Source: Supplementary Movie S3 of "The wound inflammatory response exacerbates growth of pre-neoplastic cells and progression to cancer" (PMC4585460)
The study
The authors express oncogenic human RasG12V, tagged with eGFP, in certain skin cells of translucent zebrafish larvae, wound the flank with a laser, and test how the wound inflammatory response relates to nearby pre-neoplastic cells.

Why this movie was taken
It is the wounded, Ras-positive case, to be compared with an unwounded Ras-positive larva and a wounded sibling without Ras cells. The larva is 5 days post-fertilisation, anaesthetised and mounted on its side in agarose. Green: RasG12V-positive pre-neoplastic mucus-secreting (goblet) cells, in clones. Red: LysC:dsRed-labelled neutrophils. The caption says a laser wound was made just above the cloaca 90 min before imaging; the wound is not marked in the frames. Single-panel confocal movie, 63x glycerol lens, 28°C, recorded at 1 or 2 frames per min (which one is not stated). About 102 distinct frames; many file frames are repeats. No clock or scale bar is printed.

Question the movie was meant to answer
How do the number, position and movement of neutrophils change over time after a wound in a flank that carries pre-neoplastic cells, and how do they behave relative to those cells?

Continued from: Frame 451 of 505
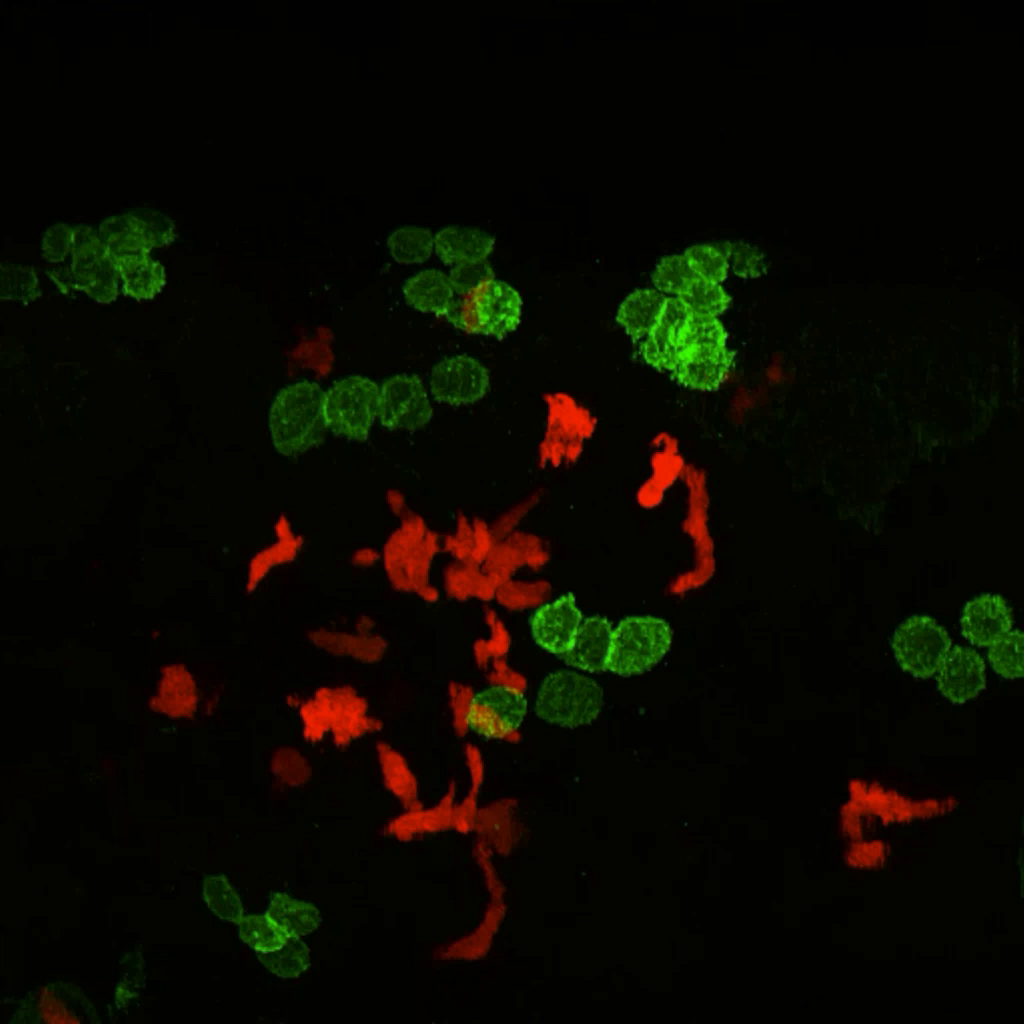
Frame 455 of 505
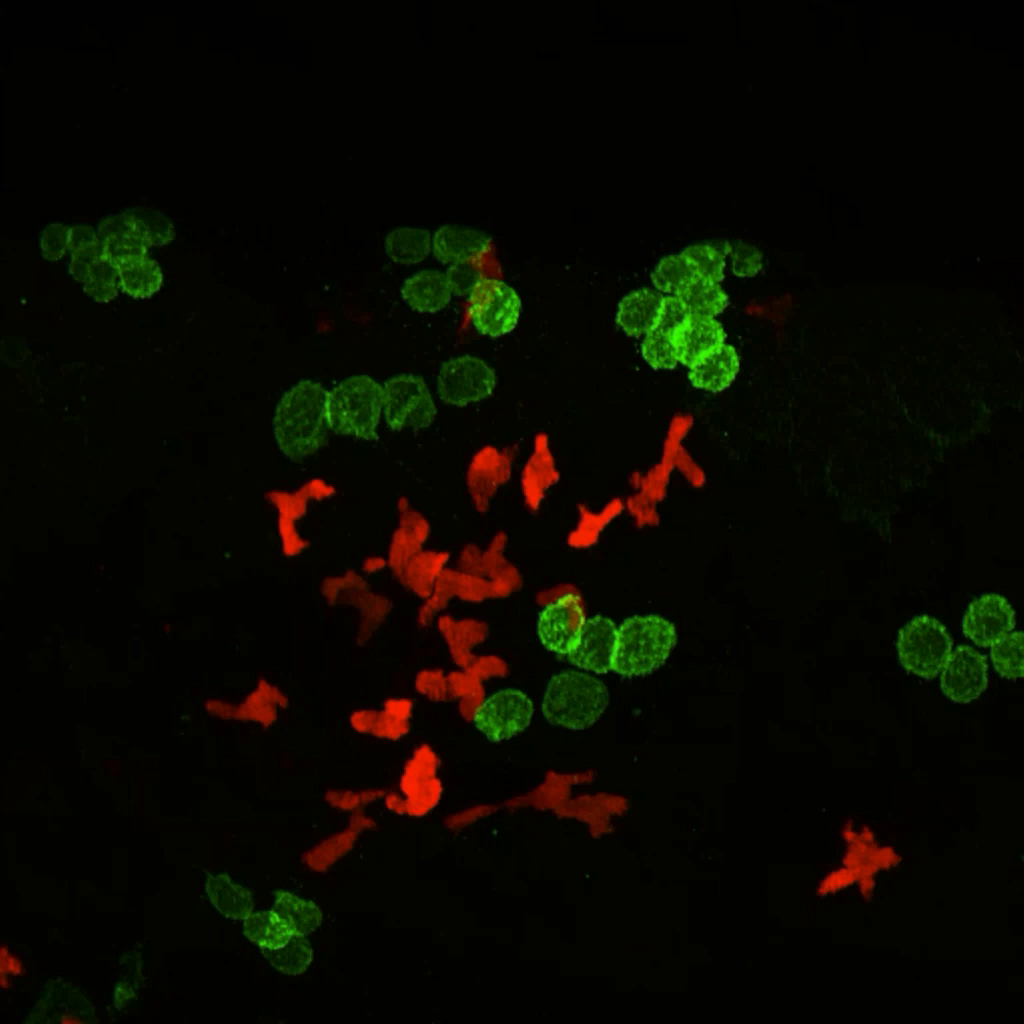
The neutrophils shift their probing from the central clone's outermost cell to its upper row, so the clump I described beside that row seems to be a pool that feeds visits as well as a resting place. In roughly 0.5 to 1 minute, the clump loosens and a neutrophil, probably from its near edge, curls over the first upper cell and overlaps part of its face. The outermost cell's face is cleared, leaving one neutrophil pressed against its margin. Its rim is continuous, which again favours surface contact over engulfment.

At the middle upper clone, the neutrophil at the junction now appears on both sides of the brightest cell, as if squeezing between neighbours, so gaps between Ras cells may serve as paths. The branched neutrophil below the four-cell clone pulls in its long arm and becomes star-shaped, more like local searching than directed travel.

Numbers stay slightly above 20, so the response is not yet resolving. The comb-like goblet edges are gone, supporting scan distortion.

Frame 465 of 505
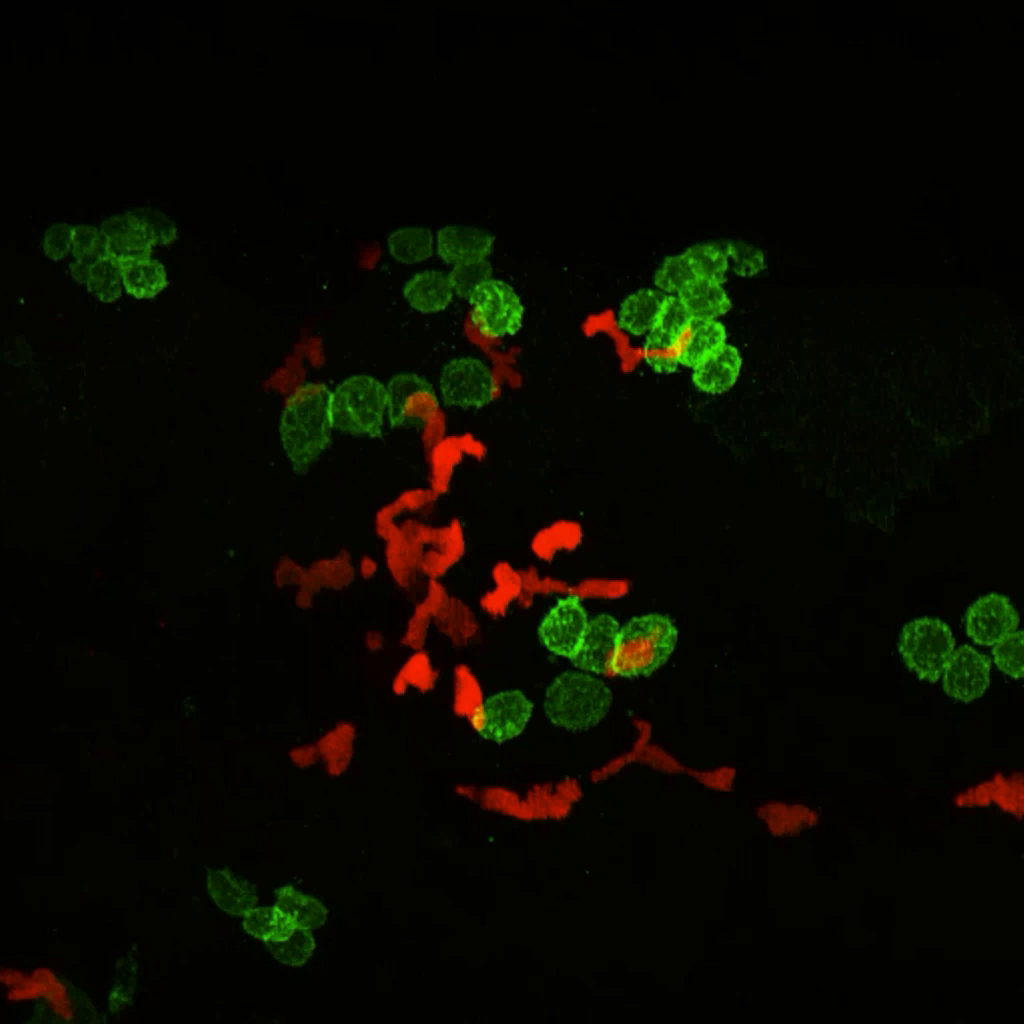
The neutrophils fan out from the central pool onto several Ras clones at once, the widest spread of contacts so far. Within about 1 to 2 minutes the chain-like clone goes from untouched to contacted at three points: one neutrophil overlaps its third cell from the central side, a dim one lies over the upper edge of its first cell, and one sliding off the middle upper clone's brightest cell reaches its fourth. Another, probably from the group beneath the large upper clone, sends a thin process across that clone's cells. Simultaneous approaches suit a cue from many Ras cells, but a dispersing crowd would also run into them.

At the central clone, the first upper cell is bared intact; signal appears at the junction beside the largest cell, then spreads over that cell's face. Its rim persists, so overlap remains likelier than engulfment. The outermost cell stays touched at its margin.

Other neutrophils remain entwined beside the clone, so retention there continues. The star-shaped neutrophil stretched out and moved on, so its searching was only a pause. Numbers stay slightly above 20.

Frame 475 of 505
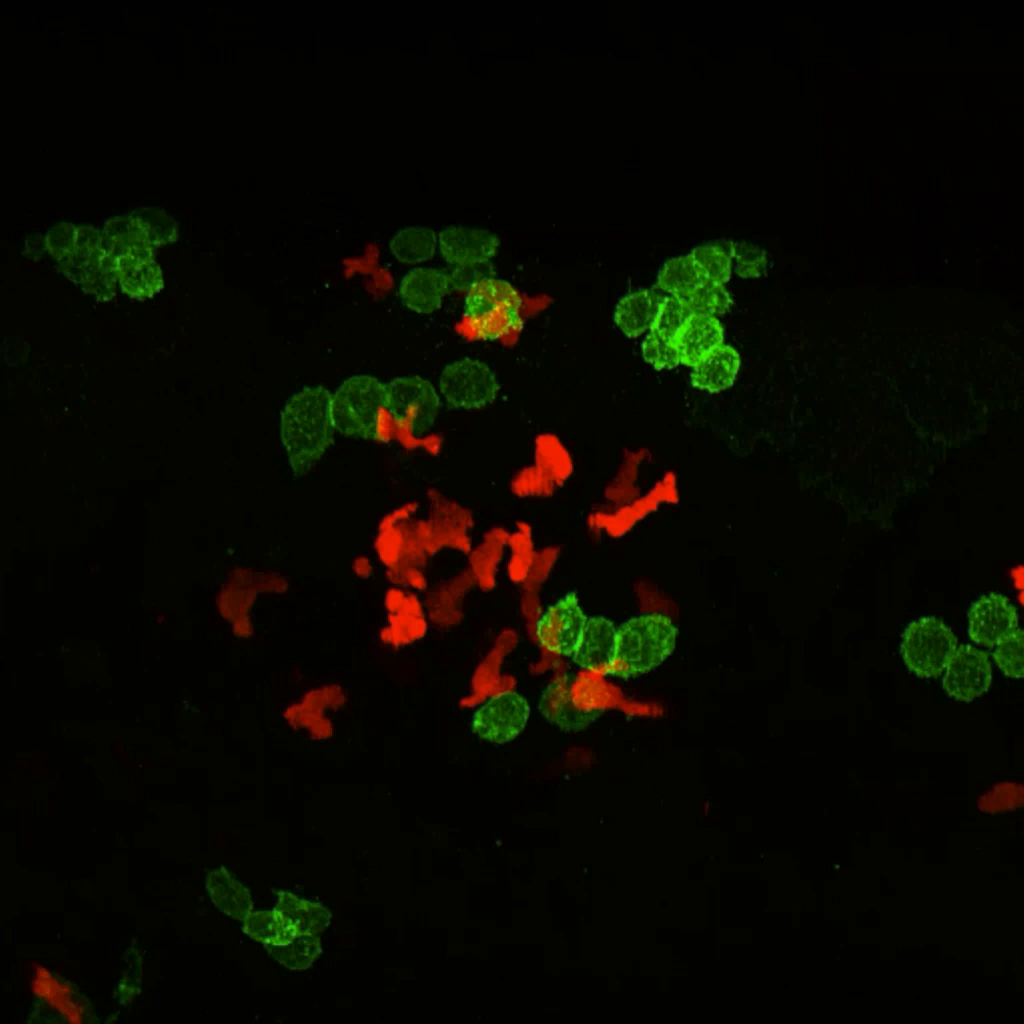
The neutrophils swap the broad spread of contacts in my last note for concentrated probing of the central and middle upper clones, so that spread lasted only about a minute and is weak evidence for a cue from many Ras cells. The large upper clone is released, the chain-like clone is almost bared, and then a neutrophil returns to the junction of its second and third cells. Repeat visits to junctions may reflect gaps that are easier to enter, or local adhesion.

At the central clone, the largest cell is cleared with its rim intact, again favouring overlap over engulfment. Neutrophils converge around the lower cell, then one lies across it and reaches up to the largest cell's underside, while another overlaps the first upper cell. At the middle upper clone, a neutrophil moves from beside the brightest cell to cover much of its face.

A neutrophil arriving at the field edge briefly overlaps the far cell of the four-cell clone and lets go, a rare visit there. One below that clone heads outward, but many stay beside the central clone. Numbers hold slightly above 20, so local retention persists, under wound cues, Ras-cell cues or both.

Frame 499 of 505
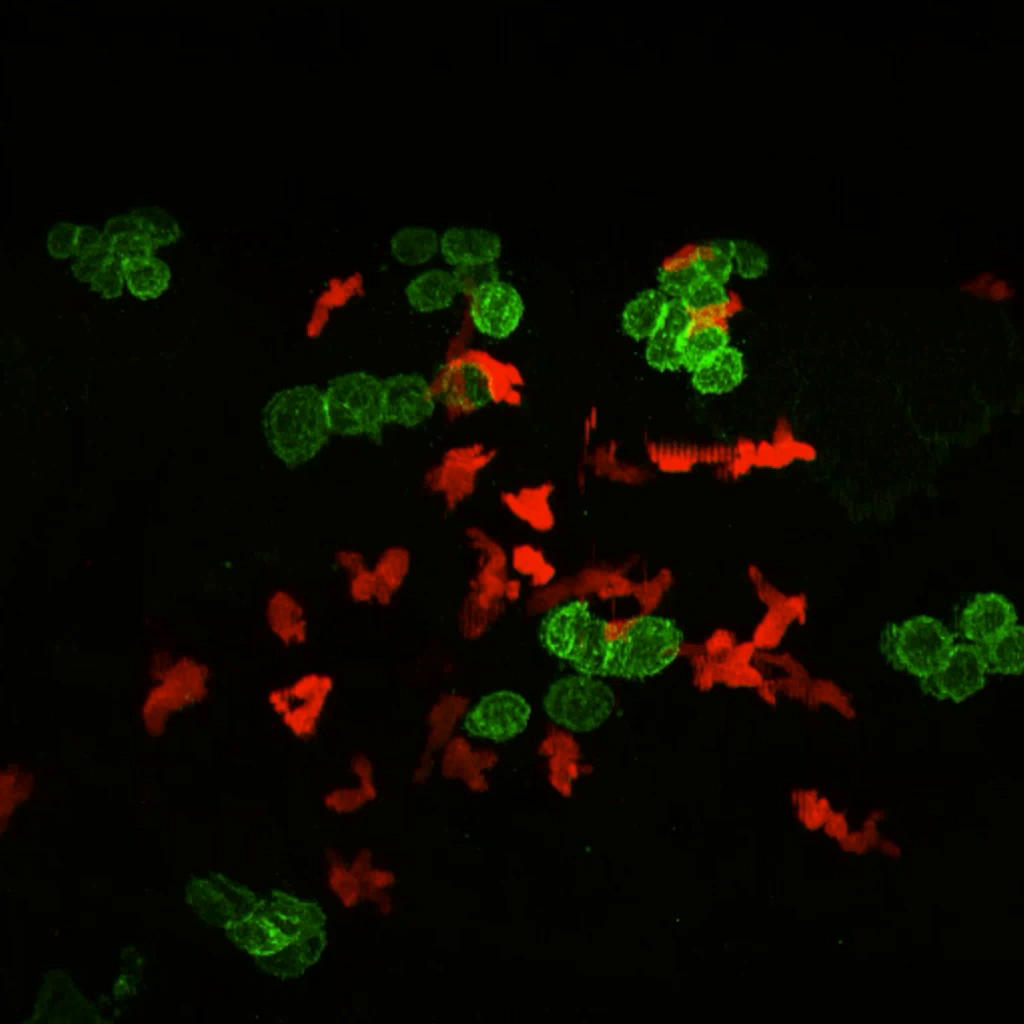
The neutrophils disperse from the central pool while others enter, so the response is spreading without shrinking. Over roughly 2.5 to 5 minutes, several come in past the four-cell clone and from the lower edge. The total climbs to about 25, although looser spacing also makes them easier to count. My last note overstated local retention, since the pool thins as soon as traffic shifts.

The central clone is released cell by cell until it is briefly bare, with rims intact, then neutrophils return to its upper row and press near its far end. Such rapid refilling suggests a persisting cue nearby, from the Ras cells or the wound, though blurring from tissue movement makes the newest overlaps less certain.

At the chain-like clone, a neutrophil, if it is one cell, crawls from junction to junction and finally wraps the end cell, using the Ras-cell surfaces as a path. Others work over the middle upper clone or push into the large upper clone, but the four-cell clone stays untouched, so proximity alone does not ensure contact.

The tiny rounded body beside the central clone meets a neutrophil and can no longer be told apart from it. The neutrophil may have taken the fragment up, or may just lie over it.

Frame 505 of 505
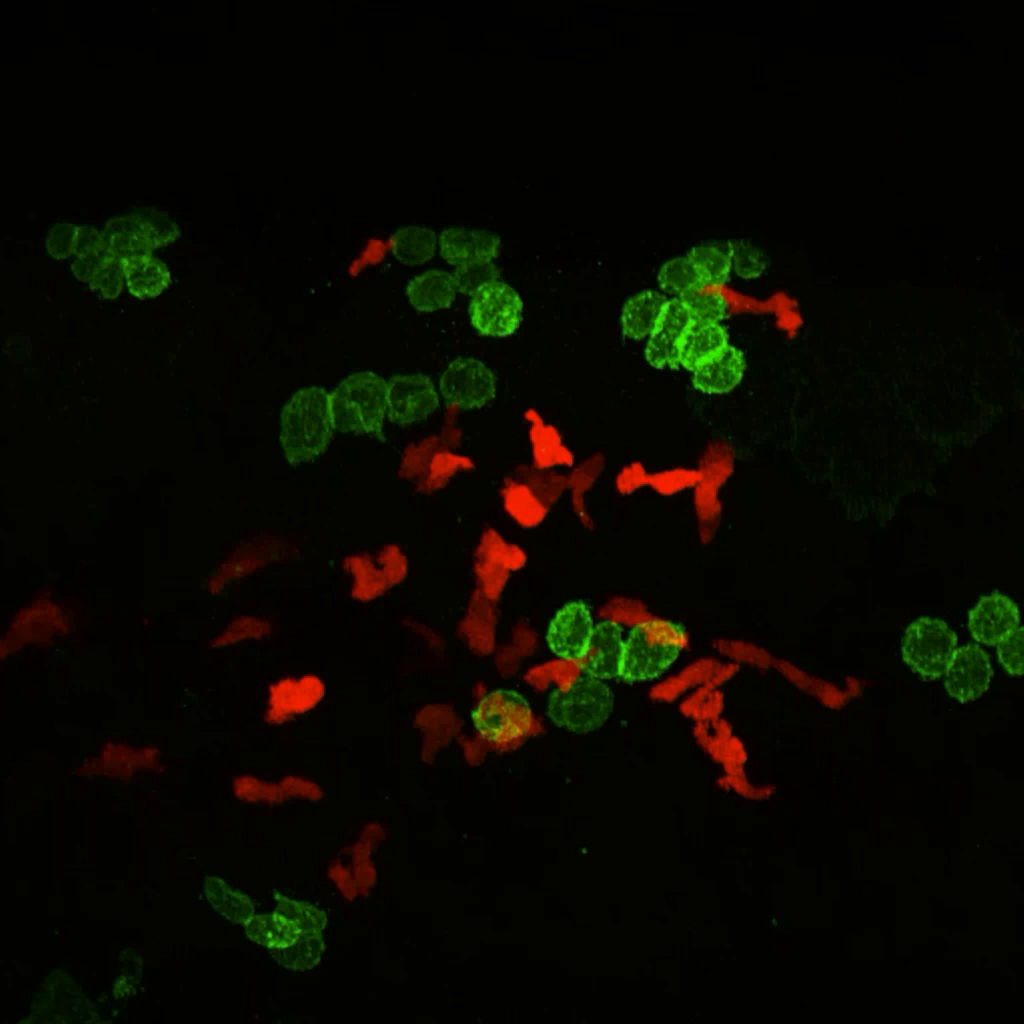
The neutrophils are still probing Ras clones as the movie ends, with no sign of resolution. In probably 0.5 to 1 minute, the one wrapped around the chain-like clone's end cell lets go, leaving the rim intact; a neutrophil with a trailing process lies just beneath, probably the same cell detaching its rear. One neutrophil stretches away from the large upper clone, and another touches the edge of the middle upper clone.

Contacts at the central clone are renewed: one neutrophil spreads over the outermost cell, another wedges between the rows, and a third overlaps the largest cell's far edge. The goblet cells are sharply outlined again, so these contacts are more reliable than those in my last note. The outermost cell's rim persists beneath the overlap, again without clear engulfment.

Neutrophils hold near 25, against about eight at the start, and the area they cover has grown nearly fourfold, so recruitment has outpaced departure. Repeated brief visits fit a Ras-cell cue added to wound attraction, but some clones are rarely or never visited and the wound is unmarked, so only comparison with control larvae can separate the two.

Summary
The flank skin carries persistent clones of RasG12V goblet cells, and neutrophils crawl among them after wounding. At one or two frames per minute, the movie spans about 50 to 100 minutes from 90 minutes after wounding. About eight neutrophils are present at first, mostly near the small clone. They soon leave it and visit four clones (by 13 to 26 minutes), then focus on the central clone (by 20 to 40 minutes). From there the response cycles: neutrophils gather beside that clone, probe its cells, disperse to others and return, while more enter than leave. Their number reaches 18 to 20 by 29 to 58 minutes and about 25 at the end, and the area they cover grows nearly fourfold.

Most contacts are brief, but the chain-like clone has neutrophil contact without a break for about 7 to 14 minutes (frames 365 to 435), perhaps by one cell. Cells uncovered afterwards have intact rims, and I saw no clear engulfment; small bites, known from other Ras larvae (PMC3001901), could be missed here. Wound signals probably bring neutrophils into the area, while short-range Ras-cell cues or chance collisions prompt the contacts. The clumps beside the central clone form and break up, so signalling between neutrophils is possible but not shown.

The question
The movie answers this partly. Neutrophils clearly increase, from about eight (frame 1) to 18 to 20 (frames 291 and 395) and about 25 (frame 505), with no resolution. Their main gathering shifts from around the small clone to beside and around the central clone. They make repeated, mostly short visits to Ras cells, and can release cells without leaving the area (frame 451). From frame 201 to 395 they often ring a sparsely occupied patch beside the central clone, which could be the wound, though cells do cross it.

The companion movies suggest how the two causes combine. The unwounded Ras larva has only about two to seven neutrophils at a time, some of them at clones. The wounded sibling without Ras cells has around ten that mostly stay in one compact group, with no comparable rise. With the NADPH oxidase inhibitor DPI, a wounded Ras larva shows only two or three that hardly travel. A growing, wandering population therefore appears only where wound and Ras cells are both present and the inhibitor is absent, but this is one larva each, in different fields. Overlap in a flattened view does not prove contact, and this movie alone cannot separate Ras attraction from wound attraction or random search.

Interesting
1. The clones are visited unequally. Neutrophils touch or overlap the central clone in about 68 of 102 time points, the chain-like clone in 31, the small clone in 20, the large and middle upper clones in 14 and 12, the four-cell clone in three, and one uppermost clone never. Clones may differ in signalling, or simply in distance from the wound. The difference is fairly certain, its cause is not. Mark the wound, vary its position, and compare visits with hydrogen peroxide and chemokine reporters.

2. A small rounded LysC:dsRed body appears between the central and chain-like clones (frames 221 to 231), stays put for about 26 to 53 minutes, and is last seen touching a neutrophil (frame 485). Neutrophils are repeatedly denser beside it than farther away. It may be a shed fragment that helps organise clumps, as pioneer neutrophils do in other zebrafish wounds (PMC8298094), or both may mark a wound cue. The persistence is certain, the role a guess. Label DNA and block leukotriene B4 signalling.

3. The small clone opens from a compact group into a V between frames 131 and 216, two cells tapering toward the neutrophil-rich skin and later shortening. Ras cells may extend toward leukocytes, or the wounded skin may pull on them. The shape change is certain, the cause open. Image a membrane marker in all skin cells to measure strain.

4. Neutrophils often lie at junctions between Ras cells or between the central clone's rows (frames 291 and 395). Transformed cells may have looser junctions, or any cell edge may guide crawling. Confidence is moderate. Image junction proteins in three dimensions beside control eGFP goblet cells, and block neutrophil integrins.

